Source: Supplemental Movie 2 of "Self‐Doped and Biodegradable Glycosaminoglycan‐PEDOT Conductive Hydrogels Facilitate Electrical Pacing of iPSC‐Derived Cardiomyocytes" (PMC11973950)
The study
The authors make injectable hydrogels from sugar polymers such as heparin carrying side chains of the conductive polymer PEDOT, and test them with human iPSC-derived cardiomyocytes, with and without electrical stimulation.

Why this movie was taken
It is listed as a baseline recording, with no electrical stimulation, of cardiomyocytes seeded as a layer on a HepK-PEDOT (heparin-PEDOT) hydrogel. The gel sits in a small PDMS well with two parallel platinum wires embedded in it (horizontal configuration). The cells carry the calcium reporter GCaMP (green, brighter when calcium rises). Widefield fluorescence, single panel, Tyrode buffer, 37 °C. The methods state recordings of 60 s; the file has 597 frames, some of them repeats. No scale is given.

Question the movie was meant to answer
Without stimulation, what does the calcium signal do over time, and is it the same across the field?

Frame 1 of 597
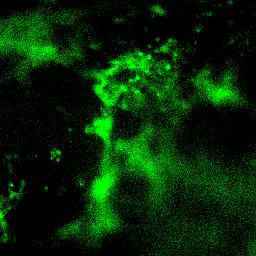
Human iPSC-derived cardiomyocytes on a heparin-PEDOT gel have gathered into clumps and strands rather than an even sheet. GCaMP shows a lumpy cluster running into a thick cord with two dense swellings, a branching arm beside it, and separate patches further out. The dark spaces are probably bare gel, although cells with little reporter or low calcium would look the same. The blurred patches probably lie at other depths on an uneven surface, so their brightness cannot be compared directly with that of the sharper cells.

In such cells generally, spontaneous depolarisation opens L-type calcium channels, and the entering calcium triggers further release from the sarcoplasmic reticulum through ryanodine receptors. The rise drives contraction, then SERCA and the sodium-calcium exchanger clear it. Gap junctions pass the depolarisation on, so connected cells can fire nearly together. iPSC-derived cells are usually immature and often pace themselves.

With no stimulation, the recording asks whether these cells fire on their own, and whether clusters joined by strands share a rhythm that the isolated patches lack. This frame cannot say whether the cells are at rest or mid-transient: the bright swellings could hold high calcium, more reporter or simply thicker tissue. Small speckled bodies away from the network may be single cells or dead remnants.

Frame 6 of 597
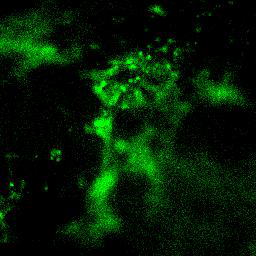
The cardiomyocytes reach the peak of a spontaneous calcium transient and then begin clearing it. GCaMP still climbs by about a tenth at first, holds near its maximum for about 0.2 s, then falls most clearly in the last frames, to roughly two thirds of peak, across the cluster, the cord and its swellings, the branching arm and the separate patch beside the cluster. The first frame therefore caught the end of an upstroke, although the swellings stay brightest and so probably also hold more tissue or reporter.

If 597 frames span 60 s, the interval takes about half a second, a plausible pace for SERCA and the sodium-calcium exchanger, blurred by GCaMP's own slow release of calcium. A lamp drop or bleaching fits less well, because the small isolated bodies keep most of their brightness; they may be quiescent or dead.

Parts of the cluster's rim dim before its lower bodies, so its pattern changes, but no clear movement accompanies this. The shared decline suggests coupling, possibly through cells out of focus, but one fall cannot establish a common rhythm. In the patch beyond the cluster's other side, the hazy region dims while a central band stays brighter, so the decline is not uniform.

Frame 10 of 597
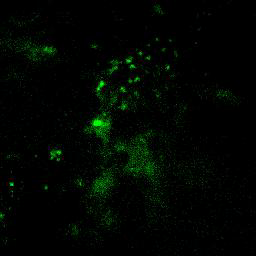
The cardiomyocytes finish clearing most of their cytosolic calcium, and the network approaches its diastolic level. GCaMP drops steeply over the first two or three frames, then more slowly, a decelerating decay expected as SERCA and the sodium-calcium exchanger remove less calcium when less remains. At roughly 10 frames per second, this tail lasts about 0.4 s.

Both separate patches dim with the cord and cluster, including the central band that earlier stayed bright, so that exception was probably only a slower or later fall. Shared timing fits coupling, although a single decline cannot prove it.

The lower swelling fades strongly, so much of its earlier brightness was calcium-dependent. The upper swelling keeps a bright core, and fixed puncta remain in the cluster; these may be reporter-rich cells, cells with persistently high calcium, or autofluorescent dead remnants. The isolated bodies also persist, further weakening a lamp drop. The puncta barely shift, so any mechanical relaxation here is small or nearly complete.

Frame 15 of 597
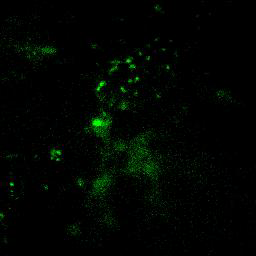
The cardiomyocytes have reached diastole and stay there: over roughly half a second GCaMP changes little in the cluster, cord or branching arm, apart from a slight further fading in the hazy parts of the separate patches, barely above the flicker. The flattening suggests that calcium removal now nearly balances resting leak and entry, although GCaMP is too insensitive at low calcium to show small drifts. No region starts a new transient, so nothing here suggests a patch firing out of step, but shared quiet is weak evidence for coupling.

The faint glow left in the cord and arm is probably resting reporter signal from thick tissue. The upper swelling's core and the cluster's puncta hold steady through this rest, so they carry a resting signal that does not decay with the transient; whether they also take part in beats cannot be told while the network is quiet, and the alternatives given earlier remain open. In spontaneously beating cells, HCN and sodium-calcium exchange currents would be slowly depolarising the membrane now, which this reporter cannot show.

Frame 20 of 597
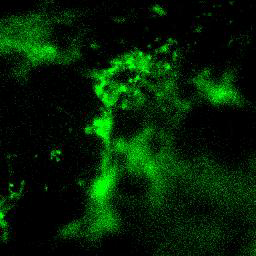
The cardiomyocytes fire a new spontaneous calcium transient. After about three more quiet frames, GCaMP jumps within one frame in the cluster, cord, branching arm and both separate patches, then climbs further in the next. That fast rise after a slower decay fits L-type calcium entry triggering sarcoplasmic reticulum release, both of which support transients in human iPSC-derived cardiomyocytes (PMC3069979), and it is probably still building at the end.

Onset within the same roughly 0.1 s strengthens the case for electrical coupling, since independent pacemakers would rarely coincide so closely. The rise is not identical everywhere: when the cluster's upper rim has covered about 60% of its rise, its lower side has covered only about a quarter. The lag could be a longer conduction route, slower release or depth, so it does not identify a pacemaker site. A lamp surge is unlikely: the rounded body beside the cord hardly brightens, so it is probably quiescent or dead.

A broad haze beyond the branching arm lights up too, so that space probably holds out-of-focus cells that could bridge the patches. The small body with thin processes at the field's edge also joins the beat, so it is active tissue.

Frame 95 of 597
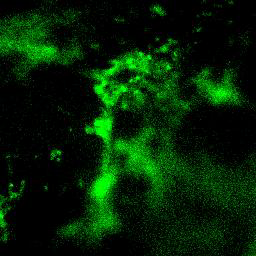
The cardiomyocyte network keeps beating spontaneously, and its rhythm can now be timed. GCaMP rises again across the same regions, stays high for roughly half a second, falls steeply, then rests near baseline until it turns up slightly and surges again. The interval since the previous upstroke holds four cycles averaging about 18.6 frames, and the last lasts about 18.2; at roughly 10 frames per second that is 1.8 to 1.9 s, or about 32 to 33 beats per minute. This suggests regular intrinsic pacing. The high phase probably reflects sustained calcium entry during a long action potential, broadened by reporter kinetics.

Cluster, cord, arm, both patches, haze and the processed cell at the edge share each visible rise and fall, supporting coupling, possibly through cells outside the focal plane. The arm keeps more diastolic glow than the patch beside the cluster, perhaps from thicker tissue or slower clearance. Peak signal is about a tenth lower than four beats earlier. Resting signal fades too, so reporter bleaching is more likely than weakening calcium release. The rounded body changes little with the beat.

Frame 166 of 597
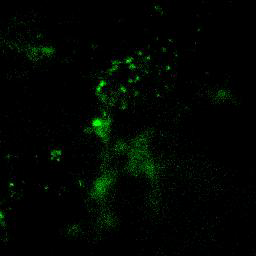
The network is still pacing itself at nearly the same rate and, by the end of this interval, seems to be starting another beat. In the last full cycle, GCaMP rises from rest across the cluster, cord, arm, patches and haze, climbs a little further, holds for about half a second, then drops steeply. After about a second near baseline, it turns up faintly in all the main regions. Upstrokes are again 18 to 19 frames apart: three full cycles separate the earlier upstroke from the last complete one, and the faint upturn falls where the fourth is due. The rate is about 33 beats per minute.

The faint upturn could be an exposure that caught only the start of the upstroke. It could also be early calcium release from the sarcoplasmic reticulum, which in pacemaking cells can help drive depolarisation through the sodium-calcium exchanger. These frames cannot separate the two. Peak signal is nearly a tenth below the beat that opened this interval, and the resting signal has sunk as well, a parallel fade that fits gradual bleaching better than failing calcium release. No region fires alone, which again favours coupling.

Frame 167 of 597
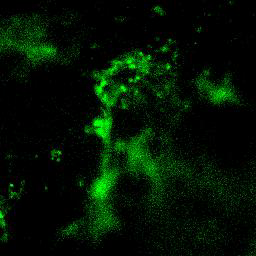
The cardiomyocytes turn the faint upturn into a full calcium transient, confirming that it was the foot of another spontaneous beat. Within one frame, about 0.1 s, GCaMP climbs steeply in the cluster, cord, branching arm, both separate patches and the haze, as expected when L-type calcium entry recruits release from the sarcoplasmic reticulum. The cells are not at the same point of the rise: the cluster's upper rim and the edge cell have covered about 70% of it, the cord and arm about 60%, but the cluster's lower side only about a third. Excitation may reach those lower cells later, or they may release calcium more slowly; one frame cannot give a direction of spread.

The thin stretch between the cord's two swellings lights up almost continuously, so active cells span it and could carry current between cluster and cord. The gap between the cluster and its far patch stays mostly dark, so any link there is probably out of focus.

In the cluster, the puncta brighten along with the tissue between them, so they probably lie in or over beating cells although they also keep a bright resting signal. They barely shift, so contraction is small or has yet to develop. The rounded body hardly changes.

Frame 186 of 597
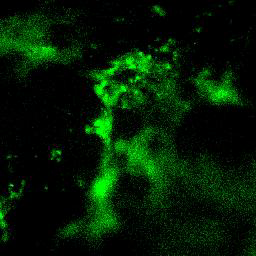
The network completes another spontaneous beat and begins the next, with no sign that its pacing has changed. GCaMP climbs to its high phase, has partly fallen by about half a second after the upstroke, is near rest roughly 0.4 s later, then surges again after a quiet diastole. The upstrokes lie about 18 to 19 frames apart, again near 32 beats per minute, and every main region takes part.

Near the peak, hazy calcium signal fills much of the space between the cluster's lower side and the branching arm. Out-of-focus cells there could therefore provide a second electrical route besides the cord, although overlap at different depths would look similar. The strand between the swellings nearly vanishes at rest, so its glow was mostly calcium-dependent.

The arm's residual glow changes little through diastole, favouring thicker tissue or more reporter over slower clearance. The cluster's puncta stay almost in place, so any contraction is too small to separate from the brightness change.

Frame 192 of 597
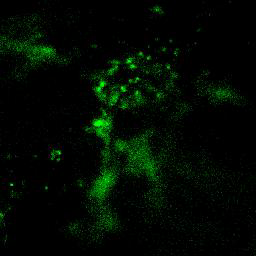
The cardiomyocytes move from the calcium plateau of this beat into rapid clearance. GCaMP stays high for about 0.4 s, slips slightly, then falls faster in each of the last two frames. A decline that starts slowly and speeds up suggests that L-type entry sustains calcium until the membrane repolarises, after which SERCA and the sodium-calcium exchanger outpace it. Reporter or display saturation could also flatten the top, especially in the swellings, but the dimmer haze and patches hold level too, which makes saturation a less complete explanation.

The cluster, cord, arm, both patches, haze and processed edge cell begin falling together within the frame rate, so the network probably repolarises nearly in step, as coupled cells would. Near the end, the haze and the patch beside the cluster have almost vanished, whereas the arm and swellings keep more signal, consistent with their higher resting glow. The side knob on the upper swelling fades strongly, so it contains active cells, while the swelling's core, the cluster's puncta and the rounded body persist.

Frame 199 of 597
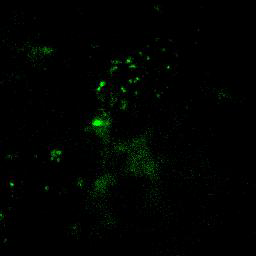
The cardiomyocytes clear most of the calcium left from this beat and settle into diastole. GCaMP falls steeply for about 0.3 s in the cluster, cord, arm and both patches, then changes little beyond flicker. The cells therefore spend roughly half of each 1.8 to 1.9 s cycle with raised calcium, a long transient that probably combines a prolonged action potential, the modest SERCA capacity common in immature cells, and slow reporter unbinding.

The fall also separates two kinds of signal within the cluster. Several elongated bodies on its lower side fade almost completely, so they are probably beating cells, while compact puncta among them persist with the swelling's core and the rounded body. A small isolated body beyond the cluster also dims, suggesting that it joins the beat despite no visible link in focus. The lower cluster bodies still hold nearly half their signal when the haze and the patch beside the cluster have lost more than three quarters, so they clear slightly later, by up to about 0.1 s. No region restarts alone, so recovery remains nearly synchronous, though residual glow in the arm and swellings still differs from that in the patches.

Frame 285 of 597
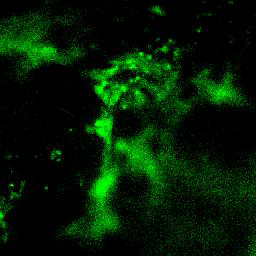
The network keeps pacing itself through about five more beats, slightly more slowly. The latest upstroke comes roughly 95 frames after the one last timed, five cycles of about 19.1 frames, or 31 beats per minute, against about 18.2 frames and 33 per minute in the beats just before. The cycle lengthens within a single beat and then stays long, so a pacemaking current or calcium cycling probably shifted slightly, although this reporter cannot say which.

Each plateau closely follows the one before it, but across the interval both the peak and the resting glow sink by a tenth or more. Such a parallel loss points to bleaching, so it gives no evidence of run-down or diastolic calcium overload.

Every main region again rises and falls together within about 0.1 s. Early in the upstroke the cord, arm and upper rim of the cluster have covered about a quarter of their rise, the distant haze and the cluster's lower side a tenth or less. They may lead by a fraction of a frame, though depth and the dark display cut-off could delay the faint haze.

A small body beside the upper swelling appears only when calcium is high, so it is probably another active cell. The rounded body brightens only slightly, perhaps from scattered network light. The puncta show no clear displacement.

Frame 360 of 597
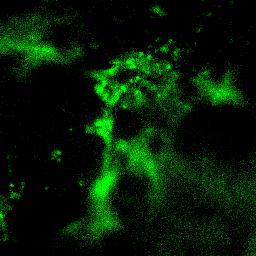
The network goes on pacing itself at the same rate, through about four more beats. The current beat begins with a faint foot, much like one seen earlier; the two lie 189 frames apart, which fits ten cycles of about 18.9 frames, or close to 32 beats per minute. Such steady timing with no stimulation points to stable intrinsic pacing.

In the cycle just completed, GCaMP falls steeply across all the main regions in about 0.3 s, stays low for nearly a second, then surges everywhere together. The plateau is about 7% lower than at the start of this interval, continuing a slow fade shared by the resting signal, so bleaching explains it better than run-down of calcium handling. The foot is clearer in the lower swelling than in the arm. This could reflect earlier calcium release there, but a partial exposure of brighter tissue would look similar.

The cluster does not light evenly: its upper rim is well up while its lower and far sides have covered only a fifth to a third of their rise, and these fill in over the next two or three frames. The late filling changes the look of the tissue around the dark hollow without any clear contraction, and the puncta scarcely move.

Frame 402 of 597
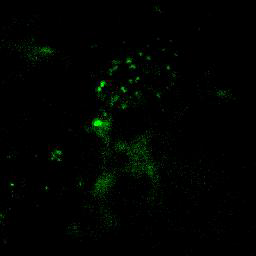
The network is still pacing itself, and each beat now looks almost like a copy of the last. The new upstroke comes about 38 frames after the one last timed, fitting two 19-frame cycles, or close to 32 beats per minute. GCaMP also falls to nearly the same level and pattern at matching points of two successive decays, one cycle apart, so calcium removal appears as reproducible as the pacing.

Between them, the cells rest, then begin rising together in the cluster, cord, arm, both patches and edge cell, reach the usual plateau and clear most of the calcium within about 0.9 s of the first rise. The strand between the swellings appears early in the rise yet is almost gone late in the decay, when the arm still glows. Cord cells could lead slightly, but the arm's higher resting signal and slower fall probably explain much of this. The cluster's puncta brighten with the beat and return to their steady resting glow, so they are not simply silent bodies, whereas the rounded body changes only slightly.

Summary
These iPSC-derived cardiomyocytes pace themselves. In such cells, L-type calcium entry, sarcoplasmic reticulum release through ryanodine receptors and SERCA reuptake all shape spontaneous transients (PMC3069979). GCaMP shows only the resulting calcium rise and fall.

Filming ran at about 10 frames per second: a companion movie of what is clearly the same field, paced at 1 Hz, beats every 10.0 frames. The first transient peaked at once and cleared by about 1 s; the next fired at about 2 s. In all, 32 transients appear in 60 s and a 33rd begins in the last frame. Cycles average 1.88 s, about 32 per minute, until an early beat near the end.

In each beat, calcium rises over 0.2 to 0.3 s, stays above half-maximum for about 0.6 s, then falls to a quiet diastole. Peak brightness drops about 40% over the movie. The resting light of non-beating bodies drops by a similar fraction, so bleaching explains most of it; slight run-down cannot be excluded. Cluster, cord, arm, haze and patches act together, probably through gap junctions. Contraction was never clearly established.

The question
Without stimulation, calcium rises and falls rhythmically, and the active regions share every beat. Frame 15 shows diastole throughout; frame 167 shows all main regions rising; frames 199 and 402 show shared recovery.

Timing is answered clearly, uniformity only partly. Regions agree to about 0.1 s, but the cluster's lower side consistently rises about 0.08 s after its upper rim. Brightness and resting glow also differ with depth, thickness or reporter level, and some bodies hardly respond. The pacemaker site is unresolved. Baseline movies of a PEDOT-free heparin gel also show spontaneous transients, slower and paired, so PEDOT is not needed for self-pacing; one field per gel cannot show whether it changes the rate.

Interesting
First, patches with no visible link in focus share every beat. Out-of-focus cells probably bridge them; coupling through the gel is more speculative. The small lags keep much the same order inside the cluster in the paced movie, so they may reflect local release kinetics or a fixed conduction route rather than a pacemaker. Volumetric imaging, faster recording and a gap-junction blocker could separate these.

Second, the rhythm wanders. Cycles last about 18.2 to 18.6 frames until frame 185, step to about 19.1, and stay between 18.7 and 19.5. Then one beat comes after only 14.8 frames, with the next beginning about 17 frames later. No frames are repeated. The early beat involves the whole network and is about 4% smaller than the trend, which fits incomplete recovery of release and argues against lost frames. Whether it is a premature beat or the start of faster pacing is unknown, because the movie ends. Longer recordings with HCN or ryanodine-receptor inhibitors would test this.

Third, the cluster's puncta and the upper swelling's core stay bright through diastole (frames 15, 199, 402), yet the puncta also brighten with each beat. They may be reporter-rich or calcium-loaded parts of beating cells, or inert bodies beneath active ones. The rounded body changes only slightly and may be quiescent or dead. Viability dye, a cardiomyocyte stain, reporter-free controls and ratiometric imaging would help.

